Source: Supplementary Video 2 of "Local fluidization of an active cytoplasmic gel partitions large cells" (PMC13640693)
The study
The authors prepare cytoplasmic extract from activated Xenopus laevis eggs that cycles between interphase and mitosis. Unlike standard preparations, the actin filaments are left intact (no cytochalasin). They use it, along with frog and medaka embryos, to study how the contents of very large cells are organised around division. There are no cells or cell cortex in the extract.

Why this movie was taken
It is part of the basic description of the untreated, actin-intact extract. Sperm nuclei with attached centrosomes were added sparsely, and a small droplet was imaged under mineral oil on PEG-coated glass at 18 °C. Single greyscale panel, apparently widefield: microtubules labelled with Tau-mCherry (brighter where microtubules are denser). Nuclei are not labelled in the channel shown. The printed clock (h:min:s) runs from 0:00:00 to 3:58:19 over 68 frames, on average about 3.6 min apart. Scale bar 200 µm.

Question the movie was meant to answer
How do the microtubule structures in this extract change in form, number and position over about four hours?

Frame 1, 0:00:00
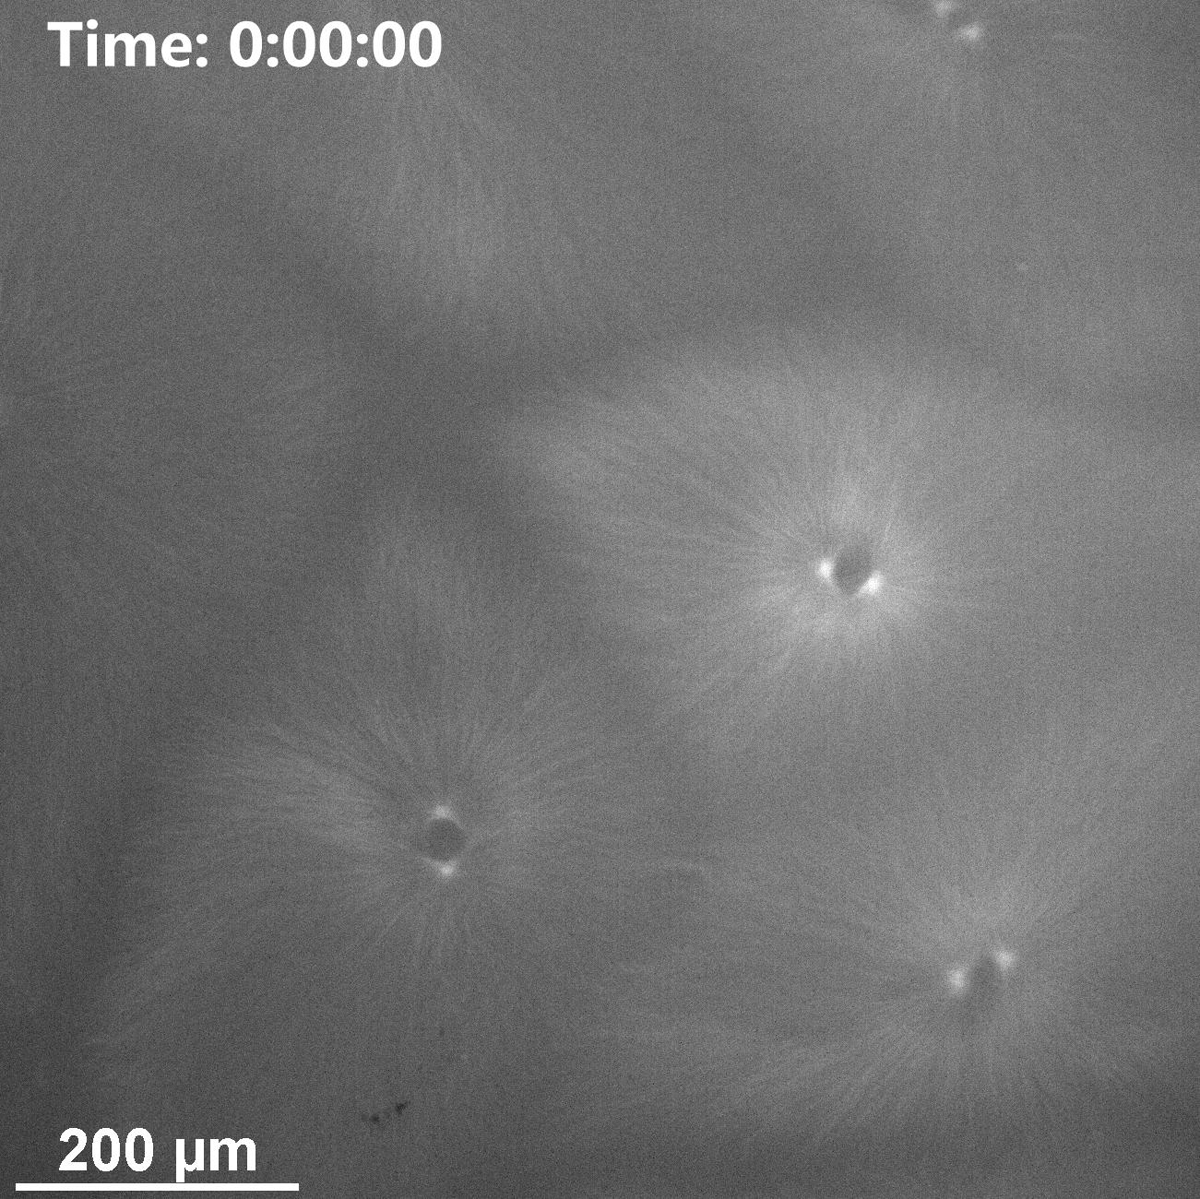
This droplet is undiluted frog egg cytoplasm without cells or a cortex, yet it keeps the egg's cell-cycle oscillator, its maternal store of tubulin and motors, and here its actin network. In such cycling extracts, rising Cdk1–cyclin B activity drives mitosis and cyclin destruction restores interphase. Each sperm brings a nucleus and centrioles, which recruit material from the extract to become working centrosomes. Low Cdk1 activity favours long microtubules and large asters, and high activity favours short, dynamic ones and spindles. The experiment asks how these structures multiply, change form and move when actin can still gel and contract.

The extract is now in interphase, probably late. Tau-mCherry shows microtubules radiating 100–200 µm from each centre, far longer than a mitotic spindle would carry. Three complete centres, and a fourth at the field's edge, each hold two bright centrosomes. In the clearest, these flank a dark, roughly 30 µm body, most likely a nucleus whose intact envelope excludes tubulin and Tau. The centrosomes have therefore already separated to opposite sides, poised to become spindle poles. Neighbouring asters meet at darker, microtubule-poor zones, which in other extract work form where antiparallel microtubules are pruned. Actin is unlabelled, so its contribution can only be inferred.

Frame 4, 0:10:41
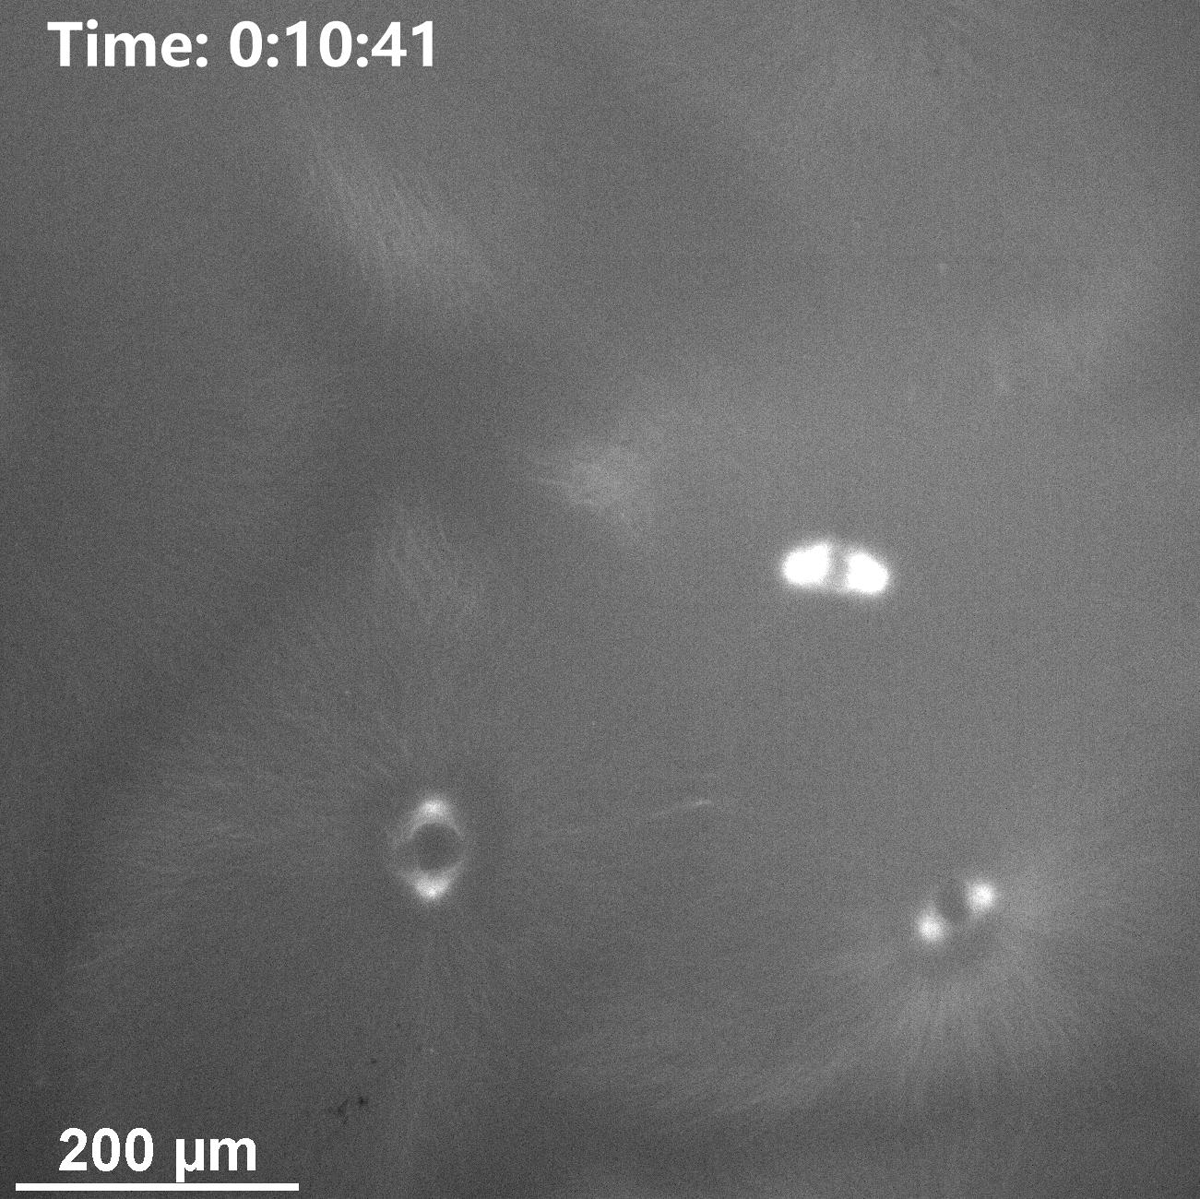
The extract enters mitosis within this interval, and the switch spreads unevenly through it. Asters change little until about 3.5 min. By 7 min the most advanced centre has lost the microtubules close around it, while two dense polar masses build at its centrosomes. By 10:41 these form a bipolar spindle nearly 80 µm long, and the dark gap has narrowed to a thin band, probably condensed chromosomes after envelope breakdown.

Old aster microtubules survive longest far from the centres, as isolated patches. The lower-right aster has lost its side facing the spindle but keeps its far side, and the lower-left nucleus, newly wrapped in microtubules, sits in a cleared ring. This suggests Cdk1 activation starting near nuclei and centrosomes and spreading outward, as in other egg extracts, although Cdk1 is not measured here. Tubulin freed from asters probably feeds the spindles.

The lower-right centre also drifts about 45 µm inward and the top one leaves the field; whether microtubule forces or actin-driven flow moves them is unclear.

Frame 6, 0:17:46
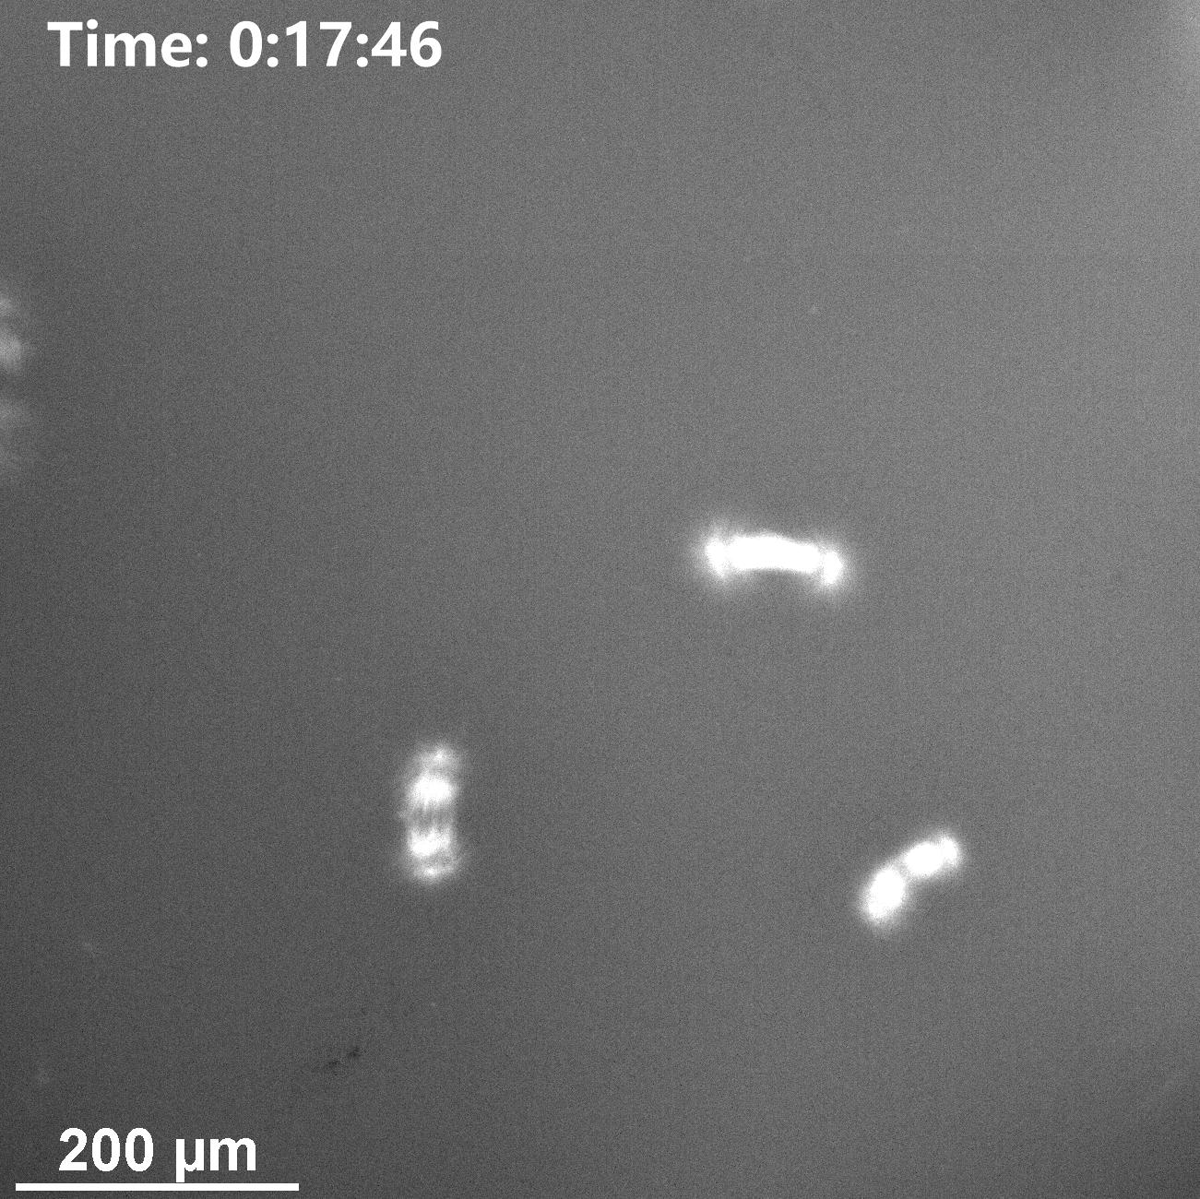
Mitosis now covers the whole field. The last old aster microtubules, beside the lower-right centre, are still present at 14:13 and gone by 17:46. This completes the clearing outward from the centres, and Tau-mCherry is concentrated in spindles. The lower-left and lower-right centres catch up, their dark nuclei shrinking as microtubules fill the space, giving spindles about 90–100 µm long.

The leading spindle stretches from about 80 to 108 µm. Its dark midline fills with microtubules, while thin gaps appear just inside its poles, where short microtubules fan out. It is probably in anaphase, with chromosomes in those gaps. The banded lower-left spindle could be in metaphase or early anaphase; without a DNA label the stages stay uncertain.

Spindles on the right drift about 40–45 µm left, the lower-left one rises, and another enters from the left. Unattached specks also converge, one travelling about 95 µm. That favours bulk cytoplasmic flow, possibly actin-driven contraction, over aster pulling or uniform stage drift.

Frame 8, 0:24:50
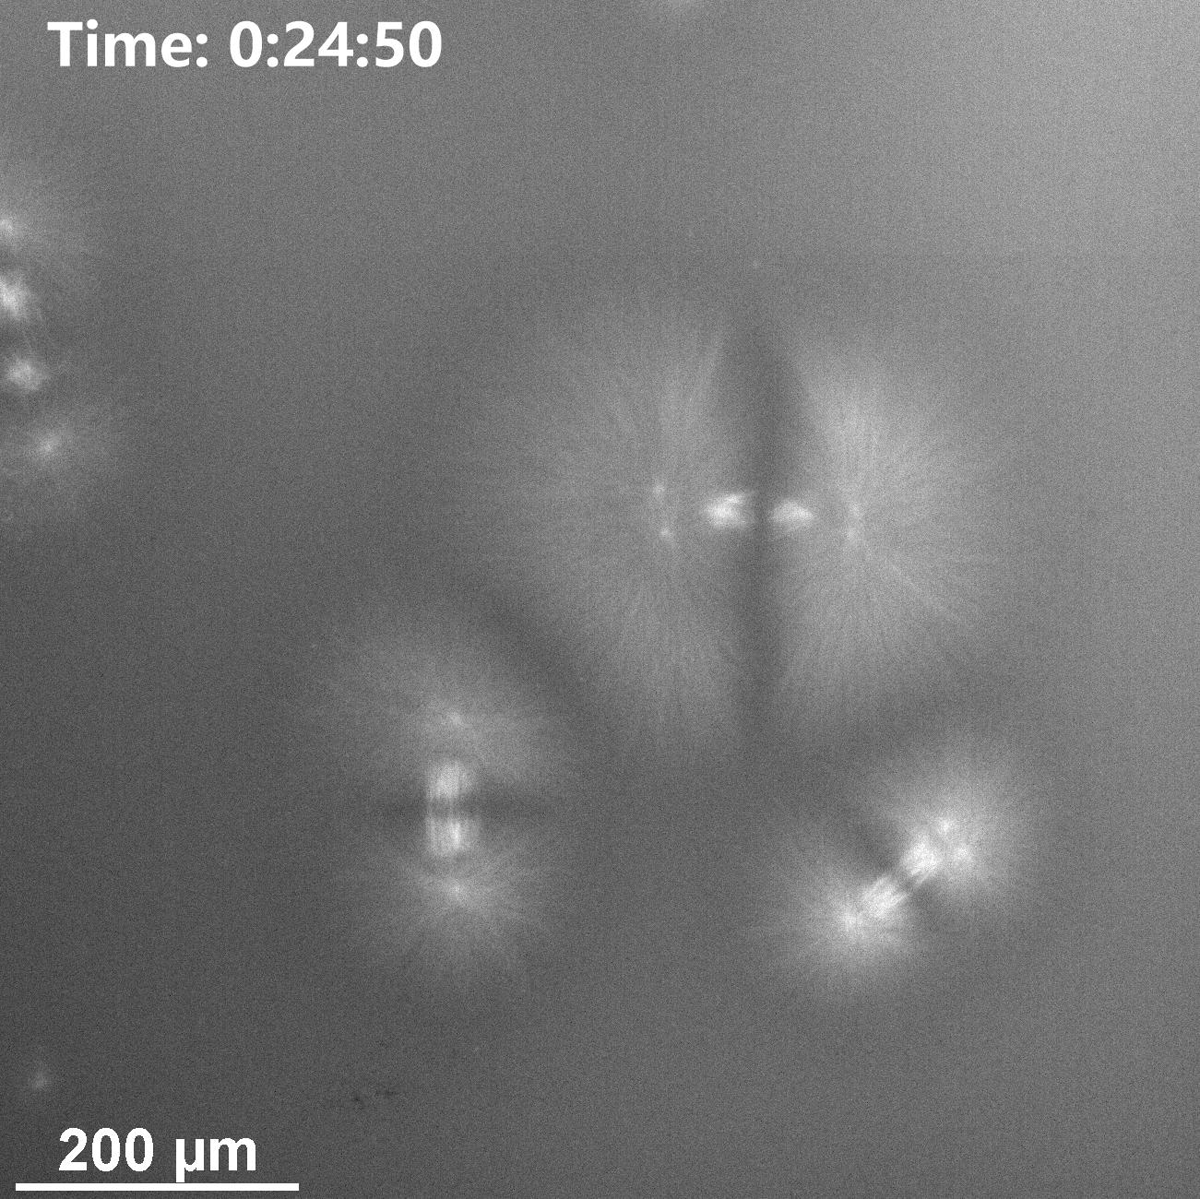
The extract leaves mitosis, and each spindle turns into a pair of interphase-type asters. The likely trigger is cyclin destruction lowering Cdk1 activity, which lets microtubules grow long again. The leading spindle goes first: by 21:18 it carries asters about 65 µm in radius, while the lower-left has small polar tufts and the lower-right is still compact. By 24:50 all have asters, so the order of entry largely carries over to exit. The leading asters' outer edge advances roughly 20 µm/min, and its poles separate from about 100 to 135 µm.

Sister asters stay apart at a dark plane, now almost 300 µm long, that splits the central spindle's bundles in two. Probably microtubules are pruned there, though Tau exclusion from antiparallel overlaps could add to the darkness. The gaps between bundles and poles widen, supporting the anaphase reading.

Paired dots at the leading poles, the left pair 30 µm apart, show centrosomes already separating for the next mitosis. Inward drift has mostly slowed.

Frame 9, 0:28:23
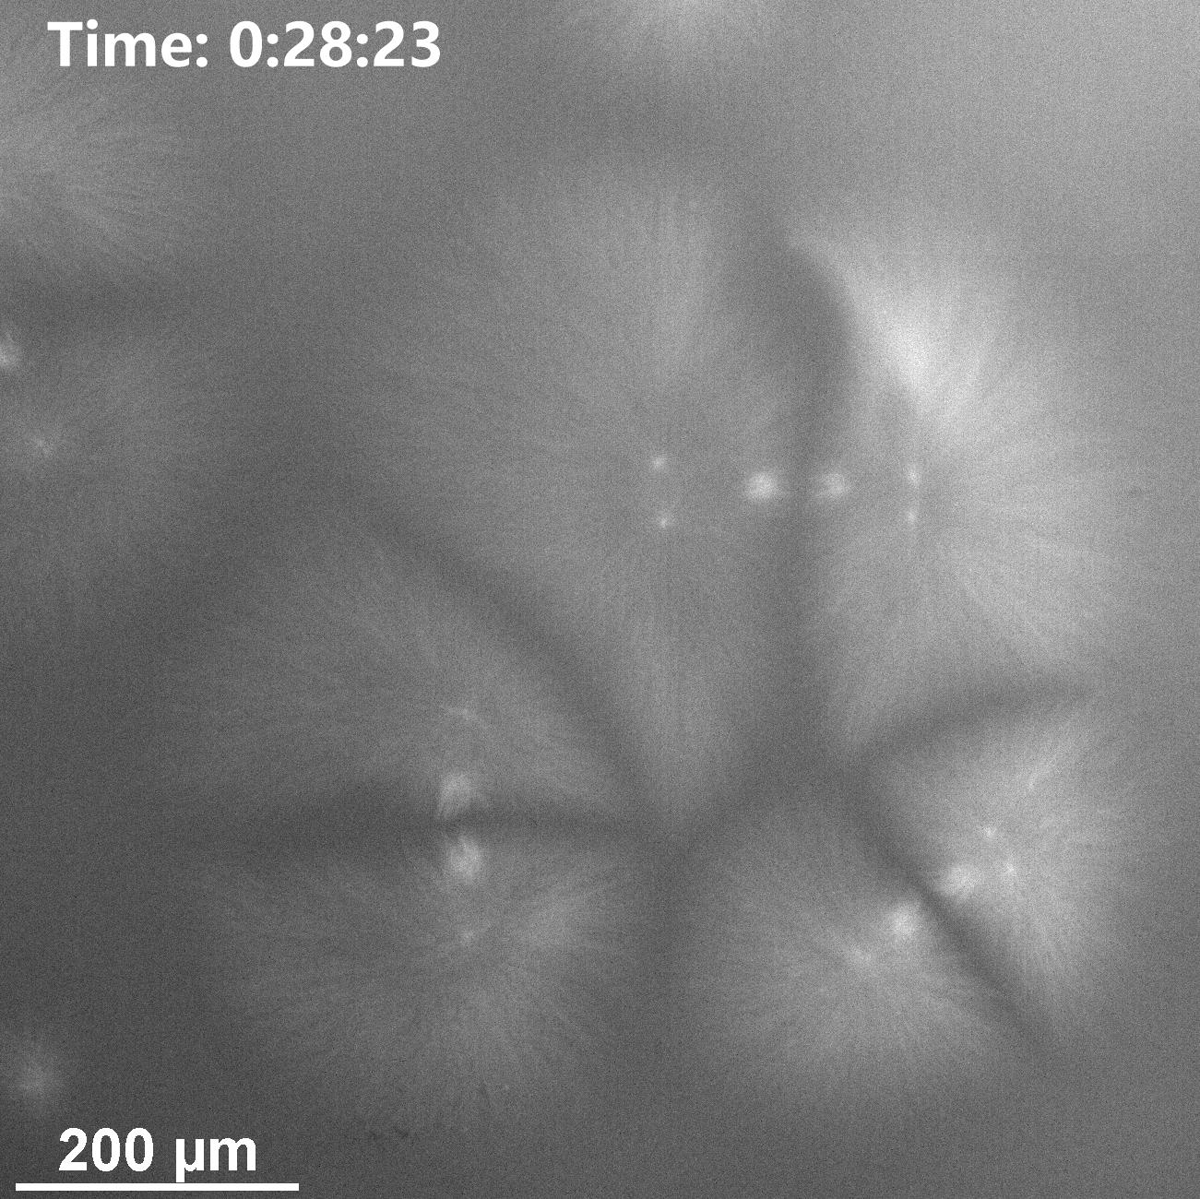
The extract is now in interphase throughout the field, and growing asters carve it into compartments. Their edges still advance roughly 20 µm/min. Dark, microtubule-poor zones now also sharpen where asters from different spindles meet, so they need neither a shared spindle nor chromosomes between them. This supports local pruning at aster contacts over mere leftovers of a spindle midzone.

Sister centrosomes keep moving apart: poles go from about 135 to 178 µm in the leading pair, 120 to 158 in the lower-left and 92 to 121 in the lower-right. In the leading pair, the split midzone bundles shrink to compact remnants still about 48 µm apart, so the poles are leaving them behind, probably pulled outward by dynein along aster microtubules. Its centrosome pairs, about 42 and 30 µm apart, lie perpendicular to the old spindle, which would turn the next division by 90°.

The leading right aster develops a dense fan of microtubules away from its centrosomes, beside a bowed boundary. Actin-driven flow might be gathering them, but actin is unseen.

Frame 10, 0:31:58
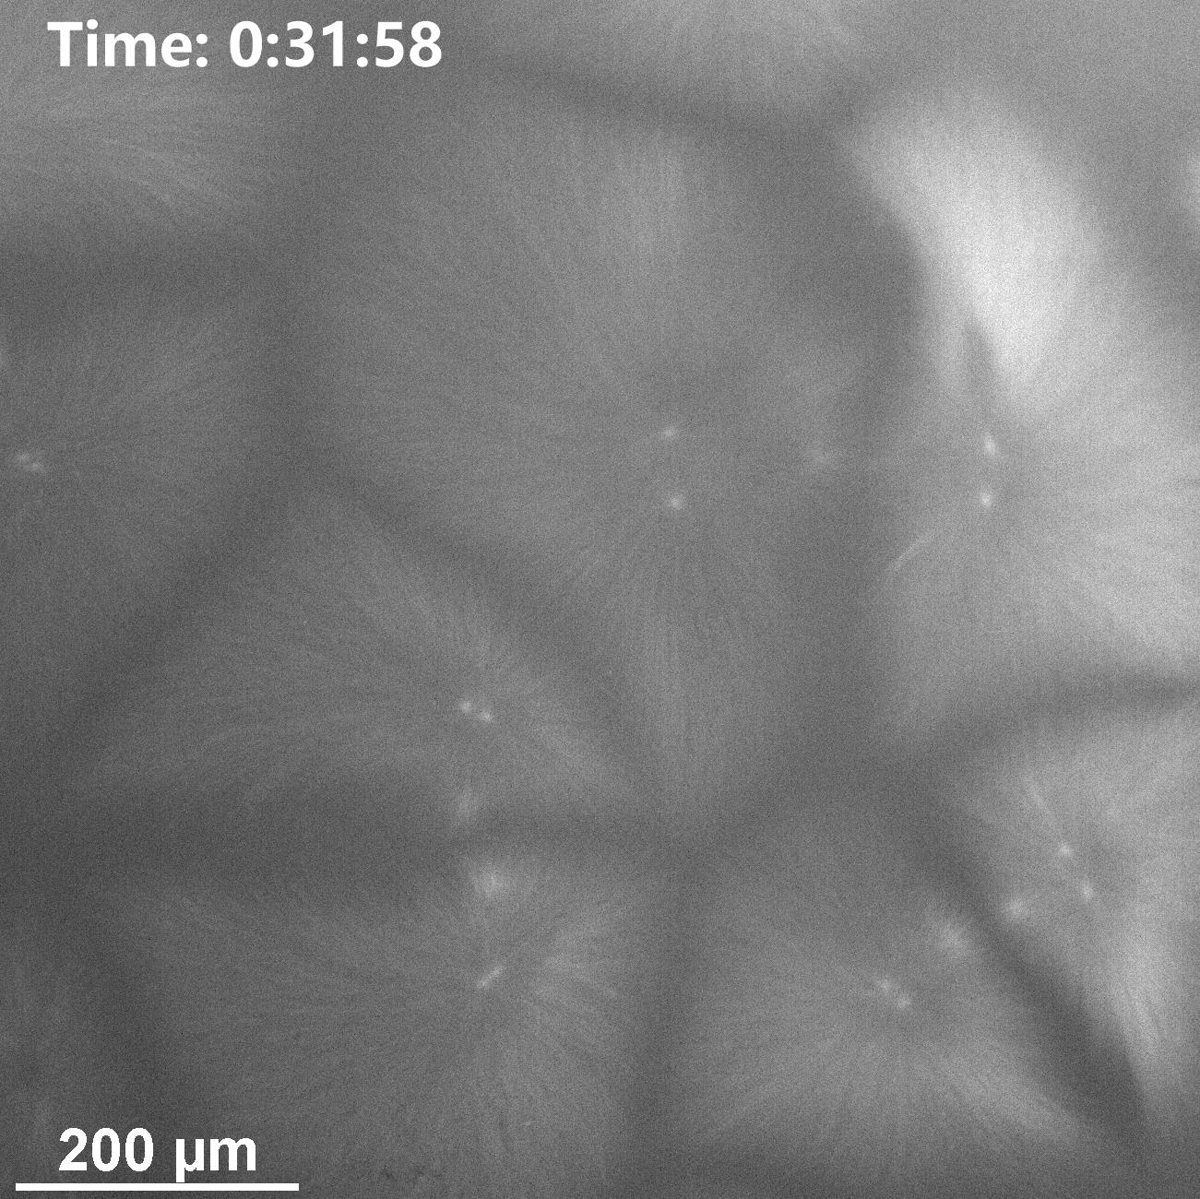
The extract stays in interphase, and expanding asters now pack most of the field into polygonal compartments. Clear microtubule-poor seams have sharpened along the top and left of the leading left aster, again between non-sister neighbours.

The lower spindles' centrosomes have also split into visible pairs, mostly at a steep angle to the old spindle axis. In the leading asters, pair spacing reaches about 50 and 38 µm.

Sister poles still separate, to about 224 µm (leading), 189 (lower-left) and 155 (lower-right). Part of this is transport: on the right, centres move up to 55 µm outward, and the lower-right midzone remnants travel roughly 35–45 µm the same way while staying about 50 µm apart. Aster pulling therefore probably acts on top of bulk flow. Midzone remnants dim in the leading pair, where only one faint one is clear, so their bundles are probably disassembling.

The leading right aster's fan becomes a dense stream nearly 200 µm long. Flow that compacts and aligns microtubules, perhaps driven by actomyosin, could explain it better than growth alone.

